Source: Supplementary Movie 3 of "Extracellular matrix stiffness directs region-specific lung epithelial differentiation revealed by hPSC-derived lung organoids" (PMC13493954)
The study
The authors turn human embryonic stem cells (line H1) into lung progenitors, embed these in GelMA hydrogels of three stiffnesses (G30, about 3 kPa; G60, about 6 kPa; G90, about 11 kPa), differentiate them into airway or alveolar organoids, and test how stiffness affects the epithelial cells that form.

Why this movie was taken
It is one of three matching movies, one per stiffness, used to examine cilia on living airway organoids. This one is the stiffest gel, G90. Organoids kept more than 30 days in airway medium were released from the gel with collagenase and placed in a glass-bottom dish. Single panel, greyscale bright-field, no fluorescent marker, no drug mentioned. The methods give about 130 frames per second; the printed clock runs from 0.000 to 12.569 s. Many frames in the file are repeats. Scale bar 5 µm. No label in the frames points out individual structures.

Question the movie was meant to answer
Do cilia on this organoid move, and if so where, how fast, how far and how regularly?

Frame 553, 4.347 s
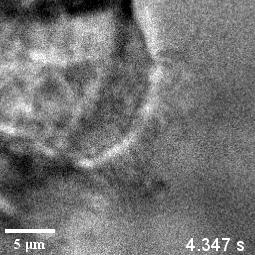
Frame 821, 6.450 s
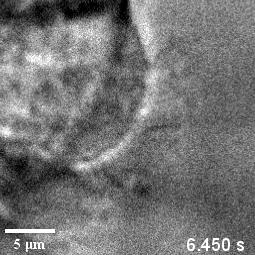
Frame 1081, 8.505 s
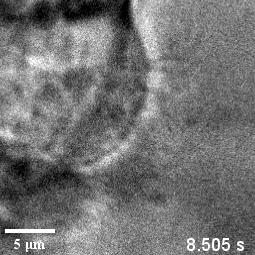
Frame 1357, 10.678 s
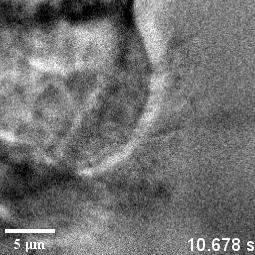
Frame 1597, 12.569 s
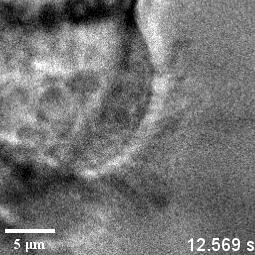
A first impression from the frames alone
The half-stroke lag between shoulder and flank may be synchronous beating seen on a curved surface. The notes read the shoulder shafts standing out while the flank streak hugs the rim as cilia half a stroke apart. At 9.686 s the shoulder shafts point obliquely away from the dome, and at 10.678 s the flank streak lies in roughly the same direction, which on the lower flank is along the rim. At 6.450 s the flank shaft stands straight out. Because the outward direction turns around the dome, cilia all pointing the same way would look erect at the shoulder and flattened on the flank. The two sites could therefore be in phase, sweeping one way together, with no metachronal wave. The directions are seen; the in-phase reading is inference.

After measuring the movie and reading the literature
Cilia around one dome beat nearly in step
On one living airway organoid, cilia along about 10 µm of one curved surface swept almost together at about 8.6 beats per second for most of a 12.5-second movie, so the half-beat delay suspected from still frames is not a lasting feature.

Do cilia on the shoulder and flank of this dome beat half a stroke apart, or do they only look that way because the surface curves? What follows rests on one dome in one movie; the two matching movies could not test it.

The shafts described are visible in the named frames. After the rocking organoid is aligned, two sharp rhythms appear. Focused cilia around the dome beat at 8.64 Hz, close to the paper's mean for this gel of 8.34 Hz. A blurred bundle below, and the residual rocking, run at 7.61 Hz. Averaging frames by position in the 8.6 Hz beat reveals single shafts along the rim. Near one third of the cycle, shoulder and flank shafts lean up along the rim; near three quarters, they point outward. Relative to their own surface they lean the same way at the same time, and their central direction turns with the surface. They are not all parallel in space.

Shaft orientation in single frames, filtered at the beat, gives the lag. At 20 of 22 sites it is within 0.14 cycle of the shoulder, and 57 of 60 one-second windows are below a quarter cycle. Sites inside the rim carry little of this rhythm, cruder alignment gives the same lags, and artificial shafts half a cycle apart were recognised as such. A lasting half-stroke lag is therefore excluded. The remaining flank delay of up to 0.10 cycle is near the method's bias; it could be a long, shallow wave, but it does not grow steadily.

Several results speak against perfect synchrony. Two sites at the top lag by 0.22-0.38 cycle. All three exceptional windows fall in the first second, and sites at frames 91-94 are scattered in phase: a brief slip or a filter edge. Without filtering, lean signs agree in only 57-62% of frames. Some background sites also carried the rhythm.

Why did stills suggest a lag? Frames 1231 and 1357 lie about half a beat apart in time by two measures. The first-second scatter may also have contributed. So the reader's in-phase idea holds, while the geometric reason is mostly unsupported. The cause of the locking, and whether the dome is one cell, are untested.

The paper measures frequency, length and amplitude. Its Fig. 3, seen in the peer-review file, shows no phase analysis, nor did I find any in the text or supplements. Local locking beside patches of another frequency is known from zebrafish nose. This is an ordinary result in a new setting.

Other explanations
1. The finder's geometric version (shafts parallel in space, so erect on the shoulder and flat on the flank at one instant): the in-phase part holds; the geometry is mostly not supported, since sweep centres turn with the local normal and both sites lean the same way relative to their surface. The smaller, one-sided flank sweep leaves room for a minor part. A fixed rotation of the frame cannot change a phase lag (established). 0.15.
2. Sustained half-stroke lag: against it, 20 of 22 sites and 57 of 60 windows, and recovery of an injected 0.5-cycle lag. 0.02. A brief loss of step in the first second: 3 of 5 sites exceed a quarter cycle there; real slip or filter edge. 0.3.
3. Long, shallow wave: 0.08 cycle over about 7 µm would be a wavelength near 90 µm. For: flank later at all three rim distances. Against: the lag steps up between arcs 84 and 96 and is then flat rather than growing steadily, and is near the bias. 0.3, compatible with the best explanation.
4. Phase shared through rocking or registration: rocking includes an 8.56 Hz peak, but orientation inside the rim is weakly coherent and integer registration gives the same lags. Coherent background sites are unexplained. 0.05.

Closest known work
Nearest: PMC9940908 (opened), zebrafish nose: cilia of one cell beat at similar frequency, frequency patches, coherence decaying at about 20 µm, phase maps of waves. Same: local phase-locking beside a region of another frequency. Differs: species, organ, pixel intensity rather than shaft angle in profile. Left as new: only the setting (a human stem-cell-derived organoid dome) and the shaft-angle measurement, in one case. PMC8827335 (opened): mammalian tracheal wavelengths of about 43-58 µm, so a 7 µm separation along the wave would give about 0.12-0.16 cycle; differs: excised trachea. PMC7468155 (opened): beat timing differs between nearby ciliated cells; differs: stained mouse epithelium, no angles. PMC11444503 (abstract only): adjacent airway cells slightly out of phase.

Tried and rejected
Pixel-intensity phase gave shoulder-to-mid and shoulder-to-flank offsets of -0.15 and -0.36 cycle, against my reading; set aside because it depends on which pixels a shaft crosses and on an arbitrary component sign. A ray fan on the rim gave lean phases jumping across the whole cycle between sites, also against; rejected because neighbouring shafts enter the fan and its shuffled null is large. Shuffled-phase amplitude exceeds or matches the measured swing at several shoulder and flank sites; its signal energy is 15-50 times lower, so split halves, inside-rim sites and injections were used instead. The 7.61 Hz flank signal looks like rocking and defocus. First control run returned nothing, rerun as a check.

